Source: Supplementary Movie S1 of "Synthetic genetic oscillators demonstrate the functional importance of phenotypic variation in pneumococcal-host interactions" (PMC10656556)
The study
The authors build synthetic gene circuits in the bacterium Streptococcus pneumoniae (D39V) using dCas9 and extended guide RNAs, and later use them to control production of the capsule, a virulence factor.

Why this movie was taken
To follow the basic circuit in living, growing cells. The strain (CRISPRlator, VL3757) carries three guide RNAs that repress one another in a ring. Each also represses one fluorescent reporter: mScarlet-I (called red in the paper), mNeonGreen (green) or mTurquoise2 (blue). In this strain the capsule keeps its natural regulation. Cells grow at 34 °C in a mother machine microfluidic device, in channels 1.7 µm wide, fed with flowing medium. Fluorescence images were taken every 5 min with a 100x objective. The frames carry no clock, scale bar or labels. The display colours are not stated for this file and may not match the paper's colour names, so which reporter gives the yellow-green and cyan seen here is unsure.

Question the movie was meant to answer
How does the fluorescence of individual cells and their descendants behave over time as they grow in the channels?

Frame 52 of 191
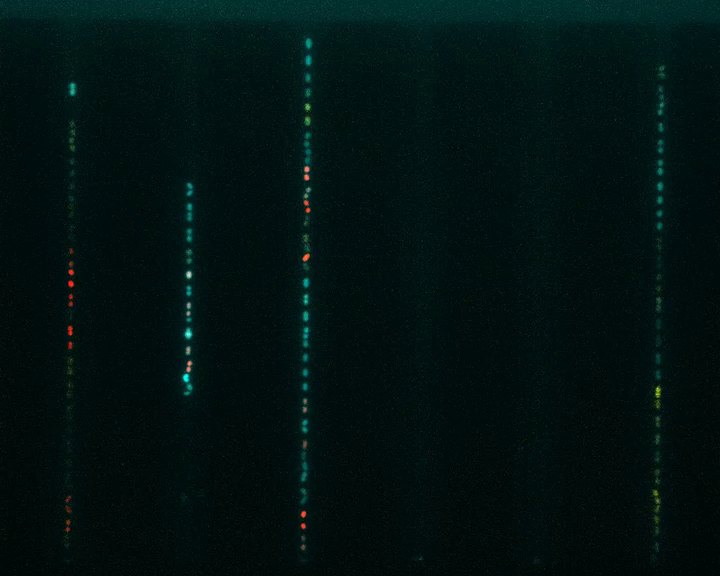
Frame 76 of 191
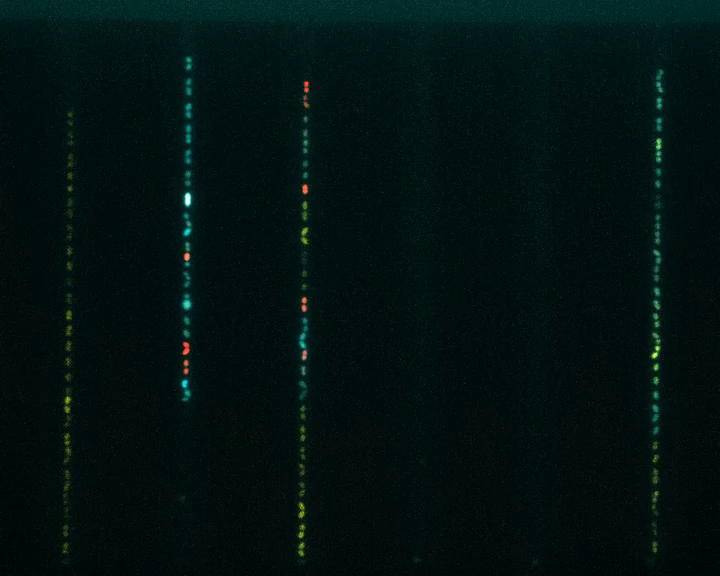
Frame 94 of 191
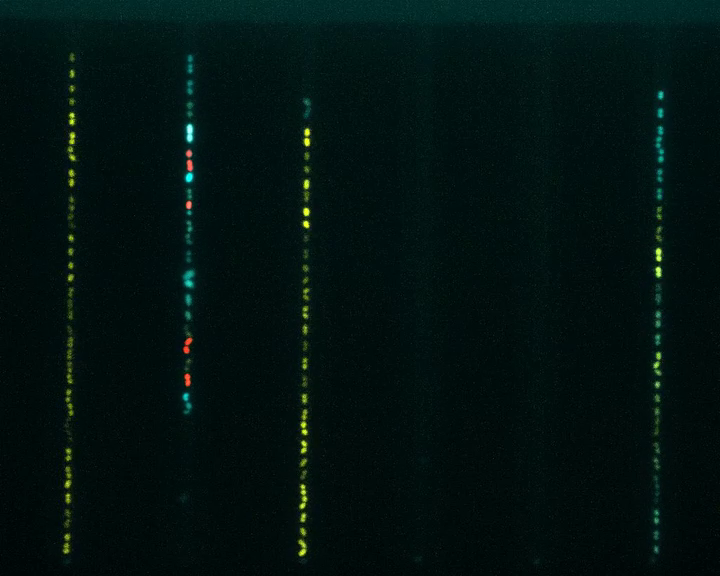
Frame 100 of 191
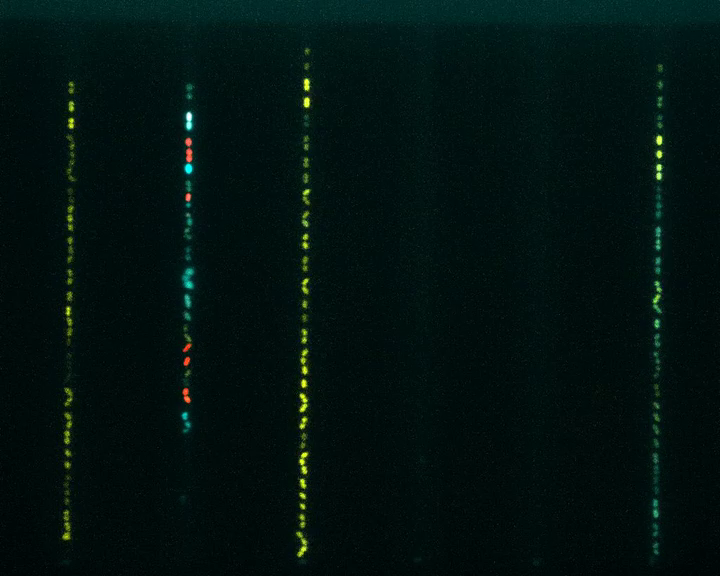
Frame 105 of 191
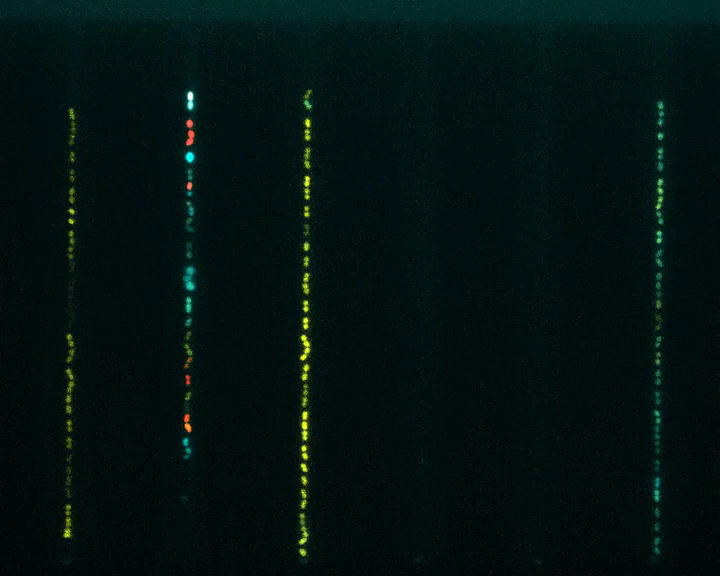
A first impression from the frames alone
Possible abortive switch: a cyan cell briefly gains mScarlet-I, loses it and returns to cyan. Seen: a bright cyan cell in a fixed part of the chain turns whitish by about frames 60-66, consistent with added mScarlet-I. It is teal again by frame 71, with almost no lengthening, and no clear yellow-green phase follows. Cells at this position stay cyan for hours and form the plug-like cluster. The notes do not describe this reversal. Inference: the ring may start the cyan-to-mScarlet-I step and fall back, so its direction may fail in slow-growing cells. Alternatively, a red cell overlapped it or was lost.

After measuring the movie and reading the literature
Brief red flash in a still-cyan cell
A cyan bacterium carrying a three-colour genetic oscillator made a red pulse lasting about two and a half hours, lost it and stayed cyan with no clear green phase; the lineage next to it did the same (2 of 8 followed groups, the other 6 turning yellow-green), and the fast fading of the red is ordinary here and does not show the circuit running backwards.

The strain carries a ring of three guide RNAs, each silencing one reporter. The reader saw a bright cyan cell in the second channel gain red, lose it and look cyan again, and asked whether the ring had fallen back a step. That question needs raw channels, phase contrast and a readout of the guides; none is available, so direction and cause are untested.

The event itself is real. Followed in every frame, the object rises from a red signal of about 1,900 to at least 11,000 between frames 50 and 61 and is back at baseline by about frame 80. Cyan barely changes and area stays at 43-59 pixels until frame 72. Neighbouring red cells brighten meanwhile, and the red does not move into the small cells above. A second cell stacked in depth is unlikely but not excluded.

Loss of red without growth turns out to be common. Of 25 flagged unsplit tracks, some of them sisters, 17 had apparent half-times of 7-20 minutes, against 12 for this cell; 15 of the 25 enlarged meanwhile. Red probably fades by bleaching or turnover once production stops, while cyan protein lingers, so a non-growing cell can look cyan again without any backward step. One stationary red cell in the second movie dimmed far more slowly, so this is not shown to be universal.

What remains is the missing green. Eleven tracks could be followed 16 frames beyond red loss; merged into groups, 6 of 8 went on toward yellow, as the ring predicts, and 2 of 8 stayed cyan: this cell and the lineage directly below. That neighbour then grew, its blue rising from about 8,000 at frame 62 to 23,600 at frame 122 with only a slight green gain. Three tracks with no measurable growth did turn yellow, so slow growth is not the explanation. Against a skipped step: the two cases are adjacent and not independent, 14 of 25 tracks were lost too early, a faint green gain appears later near both, and the target cell itself shows no new blue production in frames 72-99.

The paper does not discuss such events in the passages read, but Fig. 1e plots irregular short red pulses and steep red falls in one cell; lineage means, trees and autocorrelations would hide them. The E. coli CRISPRlator paper reports robust population oscillation. The second movie could not be tracked, and by eye shows the normal order.

Verdict: observation confirmed; an incomplete cycle is plausible in 2 of 8 groups; reversal and a link to slow growth are not shown.

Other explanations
1. Normal order with a green phase too weak to see under bright cyan: about 20%. For: faint G and R gain in frames 108-144, neighbour green-like excess up to 2.5k in frames 107-116. Against: yellow cells of the same channel reach G/B 2.5-8.5. 2. Circuit actively runs backwards, mainly in slow cells: about 8%. For: 2 of 8 groups stay cyan. Against: the second of these grew (track 212, area x1.27 in its window, blue later tripling), while three tracks with flat area (264, 260, 510; x0.95) turned yellow; no guide-RNA readout. 3. A second red cell stacked in depth and then lost: about 5%. For: bright round object that later separates into several bodies. Against: smooth rise and fall, aligned centroids, no red body leaving. Not testable without phase contrast. 4. Leak or lysis: about 2%; blue is kept and the object later enlarges. 5. Field-wide bleaching, focus or display change alone: excluded, adjacent red cells brighten at the same time. Bleaching in a cell that has stopped making red is not excluded; it is part of the best explanation.

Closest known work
Nearest: PMC10656556 (source, opened): Fig. 1e plots irregular short red pulses with the same strain and reporters. What is left as new is only this: a frame-by-frame case, with 1 adjacent repeat, of a red pulse followed by cyan and no clear green. PMC7265303 (opened): the E. coli CRISPRlator, same kind of ring, reporters with degradation tags, robust synchronous population oscillation, mentions phase drift of the original repressilator; passages read describe no single-cell aborted step. PMC6562690 (opened): pneumococcal vectors for the same fluorescent proteins; no passage found on red loss. PMC6789134, PMC5929911 (not opened, openings only): bacterial synthetic oscillators.

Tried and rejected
A first tracker lost the cell at the chain jump at frame 62, replaced by patch correlation. Tested and not supported: export of red to daughters, field-wide fading, centroid offset from a second body. Raw fast-loss hits included ordinary divisions, so only unsplit windows were used. Follow-up after red loss: 14 of 25 tracks could not be followed 16 frames, including five that were also cyan-rich (453, 509, 497, 471, 544), so 2 of 8 is a small and selected count; tracks 260 and 270 converged on one object; some follow-ups had correlation as low as 0.77. Slow growth as a cause: not supported; 15 of 25 flagged tracks enlarged at least 1.21-fold in the window. S2: kymograph and frames only; its stationary top cell dimmed only from 171 to 82 over 32 frames, against a universal fast red loss, although continued production there is possible.

